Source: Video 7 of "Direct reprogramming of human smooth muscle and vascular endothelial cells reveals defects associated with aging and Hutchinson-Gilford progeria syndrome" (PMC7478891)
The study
The authors turn human skin fibroblasts from young, old and Hutchinson-Gilford progeria (HGPS) donors into induced smooth muscle cells (iSMCs, by MYOCD) or induced endothelial cells (by ETV2), and compare their gene expression and their effect on vascular permeability in microfluidic devices.

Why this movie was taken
It is one of three matching permeability films with HGPS iSMCs (untreated, BMP4 antibody, Jagged 1 antibody); this is the BMP4 antibody condition. The iSMCs sit in a fibrin gel in the central channel; endothelial cells form a monolayer in the adjacent lateral channel, covering its interface with the gel. BMP4 blocking antibody (2 µg/ml) was given from 1 day after iSMC seeding, renewed daily. Red is 70 kDa fluorescent dextran, injected into the endothelial-lined lateral channel; the cells themselves are not labelled in this view. Single panel, confocal. The methods give stacks every 3 min; the file has about 5 distinct frames, with no printed clock or scale bar.

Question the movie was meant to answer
How does dextran distribute over time between the channel and the gel across the endothelial barrier when BMP4 is blocked?

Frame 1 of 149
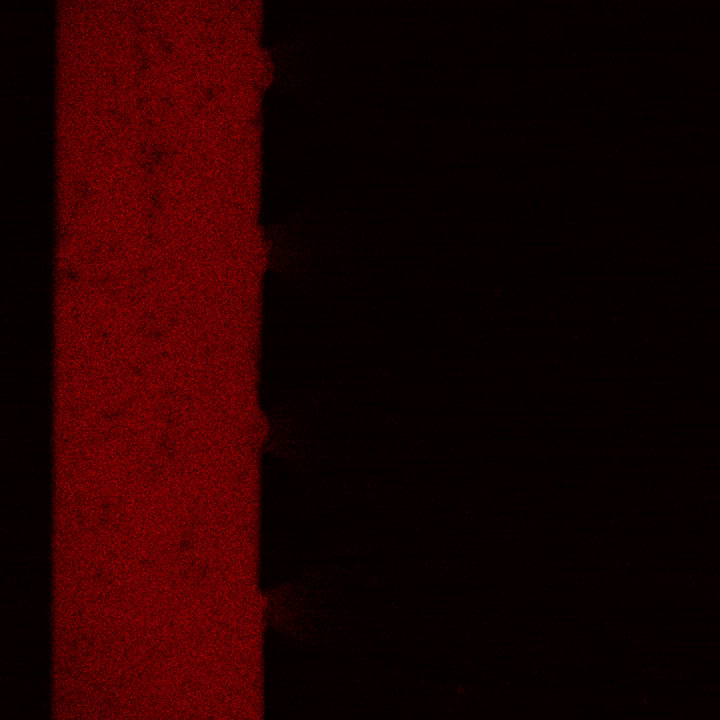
The endothelial monolayer is holding most of a tracer back from the gel it lines. In this vessel-wall model, endothelial cells cover the openings between a lateral channel and a fibrin gel holding smooth muscle-like cells reprogrammed from progeria fibroblasts. In other endothelia, VE-cadherin and tight junctions restrict passage between cells, so a 70 kDa dextran, roughly albumin-sized, crosses slowly unless junctions loosen or cells are missing. Fibrin's pores are far larger than dextran, so the monolayer should be the main resistance. Smooth muscle cells can alter those junctions through secreted factors. Here a blocking antibody neutralises BMP4, testing whether that signal from the diseased cells makes the barrier leaky.

Dextran now fills the channel almost evenly, while the gel beyond is nearly empty. Barrier function is not perfect: faint plumes fan into the gel at all four openings, strongest at the lowest, where dextran passes between the dark, impermeable stretches that are probably the device's posts. The plumes' unequal strength suggests local differences in junction tightness or coverage. Small dark patches within the channel are probably endothelial cells excluding dextran. One frame cannot give a permeability; that needs the rate at which the gel fills, compared with the untreated film.

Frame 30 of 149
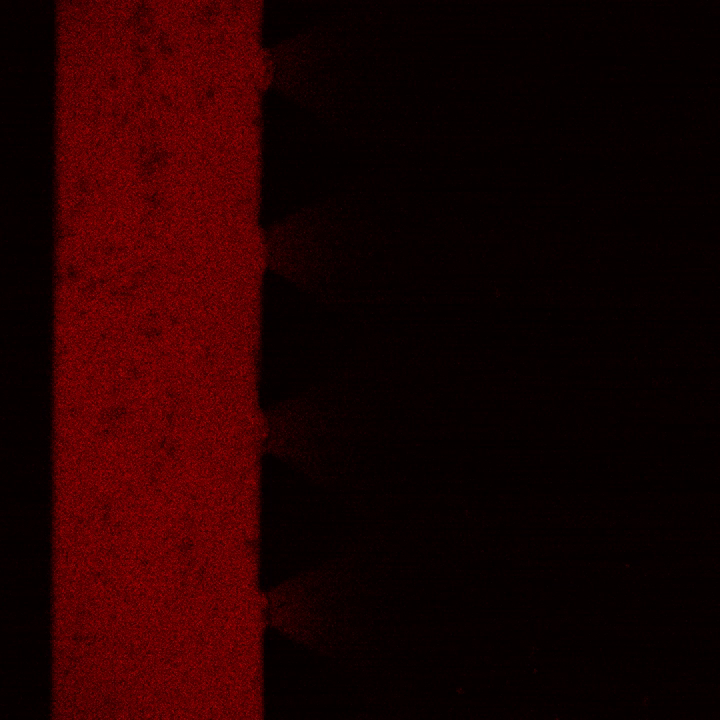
The endothelial monolayer is leaking at all four openings rather than failing at one. Since the first stack, the dextran in the gel has risen about 2.6-fold and spread deeper and wider, yet just behind the cells it is still only about a quarter of the channel signal. That persistent step means crossing the monolayer, not moving through fibrin, still limits transport. Once past the cells, dextran probably diffuses freely: each plume fades smoothly with distance and fans out as the gap between posts widens. The channel is about as bright, so the supply is nearly unchanged.

The lowest plume is still the strongest, about 1.5 times the mean of the others, but all four have gained comparable amounts since the first stack. Its lead therefore seems largely a head start, and current passage is probably spread over many cell-cell contacts, although small gaps in coverage cannot be excluded without a junction label. Several dark patches in the channel hold their positions, as attached endothelial cells would. This is the next distinct stack, so about 3 minutes have probably passed.

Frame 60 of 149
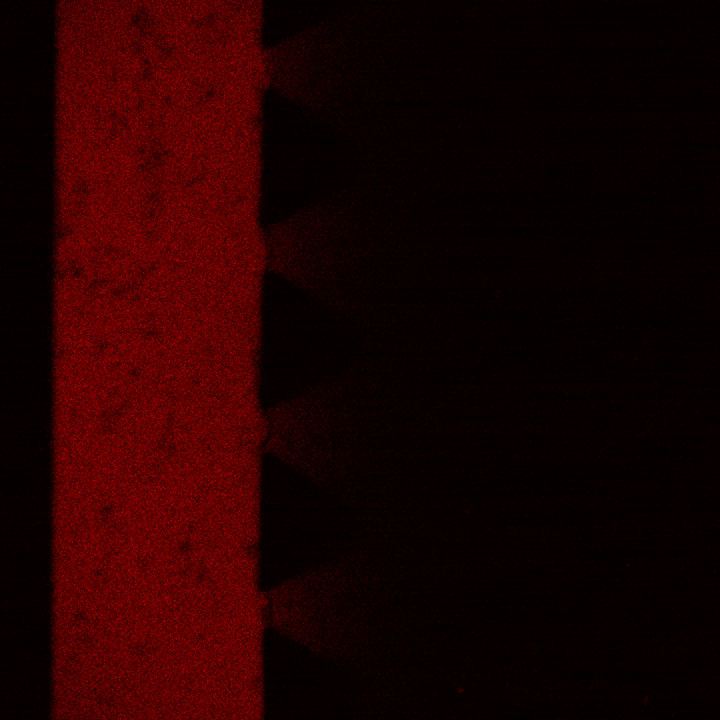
The endothelial monolayer keeps leaking at a slow, steady pace, with no sign of a junction suddenly giving way: the gel has gained about as much dextran in this step as in the last. Dextran has moved deeper from all four openings, and the plumes' faint outer edges are beginning to meet beyond the posts. Just behind the cells the gel has also brightened, from about a quarter to a third of the channel signal, so somewhat over half of the newly arrived dextran is still within the funnels between the posts. The remainder has probably diffused onward into the wider gel.

The lowest plume remains the strongest, about 1.3 times the mean of the others, but its recent gain is close to theirs, which keeps a single especially leaky site unlikely. At the two lower openings, a thin dark curve separates channel from plume; this is probably endothelial cell bodies excluding dextran, with passage between or around them. At the top and third openings, the dextran-filled pocket that bulged into the gel in the first stack has shrunk, perhaps because the cell layer is relaxing or reshaping. The channel is only a few per cent dimmer, so the supply is little depleted.

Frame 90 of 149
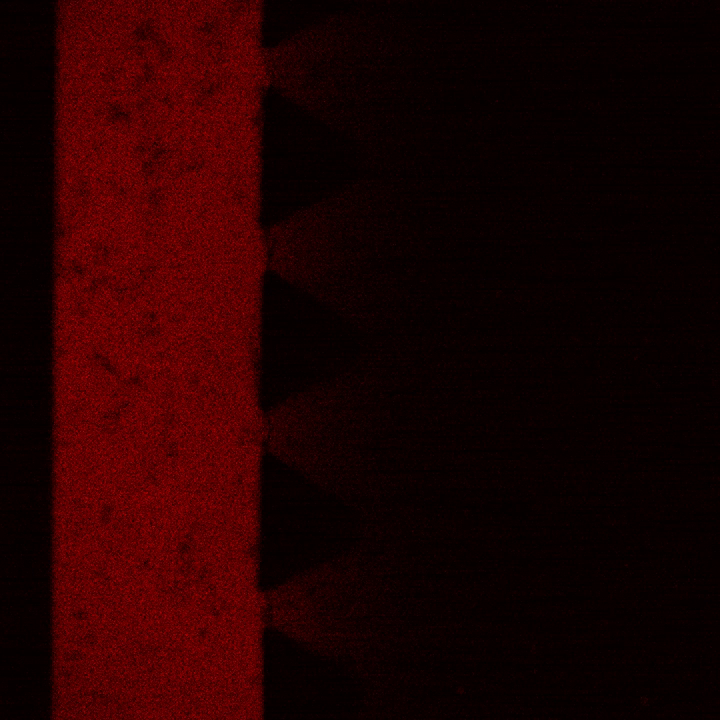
The endothelial monolayer still limits dextran entry, and the leak continues without acceleration: this step adds about as much dextran to the gel as each earlier one. Faint dextran now reaches further into the shared gel beyond the posts, where neighbouring plumes blend. Just behind the cells the signal is still climbing, but by less each time, to a little over a third of the channel. Only about half of the new dextran now stays within the funnels between the posts, as expected if diffusion into the wider gel carries more of it away. No plume pulls ahead, as expected if the four stretches of monolayer have similar resistance.

The endothelial cells are probably not all static. The pocket of dextran at the third opening has nearly gone and its dark outline has changed shape. In the channel, two dark patches, one of them elongated, have appeared where there was none in the previous stack, while others keep their places. Cells moving in or a change in cell height could explain this; the posts stay sharp and in place, which argues against a large focus shift. Whatever the cause, it brings no local burst of dextran that would indicate an opening gap.

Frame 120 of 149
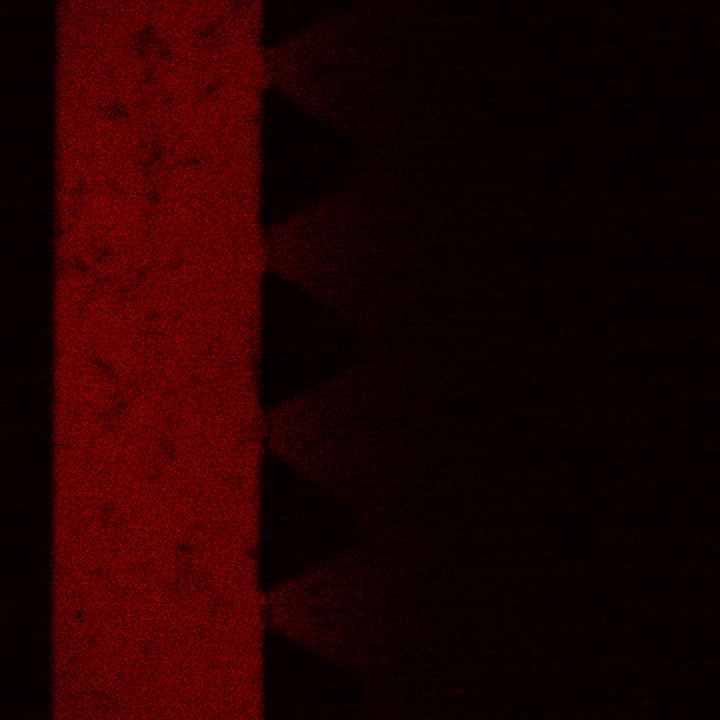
The endothelial monolayer is still leaking slowly and has neither sealed nor given way. Dextran from neighbouring openings now fills more of the gel beyond the posts, so their far ends stand out as dark outlines. The gel just behind the cells has gained only slightly, to about 40% of the channel signal, and for the first time most of the newly entered dextran lies beyond the funnels. The remaining step at the cell layer shows that it is still an important resistance.

All four plumes gain by similar amounts, with the lowest still about 1.2 times the mean of the others, as expected if leakage is spread across the monolayer and the lowest opening merely began ahead. The dextran pockets that earlier bulged into the gel at the top and third openings have shrunk further, leaving a nearly flat boundary at both. The two recently appeared dark patches remain and others darken; these are probably endothelial cells reshaping or moving modestly.

If stacks are 3 minutes apart, this is about 12 minutes in. In the paper's untreated film, the gel behind the cells has almost matched its channel by the same stack, so the step kept here is what a tighter barrier with BMP4 blocked would produce, although single films cannot establish that.

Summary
Endothelial cells cover four openings between a dextran-filled channel and a fibrin gel holding progeria smooth muscle-like cells. Dextran can pass from channel to gel only across this layer, between the impermeable posts, and then spreads through fibrin, probably by diffusion. In other endothelia, intercellular junctions restrict such passage, and a related ligand, BMP6, loosens them by driving VE-cadherin phosphorylation and internalisation [PMC4732303].

The file holds five distinct stacks; the times assume 3 minutes between them. At 0 min (frame 1), most dextran was confined to the channel, with faint plumes at all four openings. By about 3 min (frame 30) the plumes were wider and deeper. By 6–9 min (frames 60 and 90) their edges blended beyond the posts, and by 12 min (frame 120) faint dextran extended through more of the shared gel. Each step added a nearly equal amount, bringing the dextran in the gel to almost eight times its first value. Just behind the cells it rose from about 15% to about 40% of the channel signal, by less each time. The channel faded by about 9%, through loss of dextran, bleaching or both. The monolayer therefore remained an important resistance, leaking steadily without a visible local rupture.

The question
With BMP4 blocked, dextran stays mostly in the endothelial-lined channel while a small fraction enters the gel at every opening and spreads inward. Frame 1 shows the initial retention and early leak, frames 30 and 60 the advancing plumes, and frames 90 and 120 their merging while the channel-to-gel step persists.

The matching films give this meaning. The untreated culture starts with a similar amount of dextran in its gel, but by the last stack the gel behind the cells has reached about 95% of channel signal and holds about five times as much dextran as here. The Jagged 1 antibody film lies much closer to this one, at about 55%. This agrees with a tighter barrier when BMP4 is blocked, and it shows that the device and optics alone do not create the step. These are single representative films, with unknown delay after injection and possible pressure-driven flow, so they do not prove the effect or give a permeability value. Replicates, an isotype-antibody control, a cell-free gel, calibrated geometry and confirmed times are needed.

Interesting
1. The lowest plume starts with about twice the mean dextran of the others and ends with only about 1.2 times, because later gains are similar at all four. The initial excess could be a brief early leak, perhaps from injection pressure, followed by passage through many junctions. I am fairly confident in the similar gains, less so in the route. VE-cadherin labelling with flux measured at each opening would test it, and differently sized dextrans would probe the size of the pathway.

2. The dextran-filled pockets bulging into the gel at the top and third openings shrink from stack to stack and are nearly flat by frame 120, while the posts stay fixed. The endothelial layer may bow into the gel and relax as injection pressure falls, or its cells may reshape and fill the pocket. I am confident of the retraction but not of its cause. Membrane-labelled stacks with controlled pressure would separate these.

3. Some dark patches in the channel persist, but two appear between frames 60 and 90 and remain in frame 120, and the total dark area roughly doubles over the film. They could be endothelial cells moving, thickening or rounding, perhaps after the medium change, or loose cells settling. I am moderately confident they are cells, but not which of these they are doing. A live cell label and a fixed focal reference would test this.

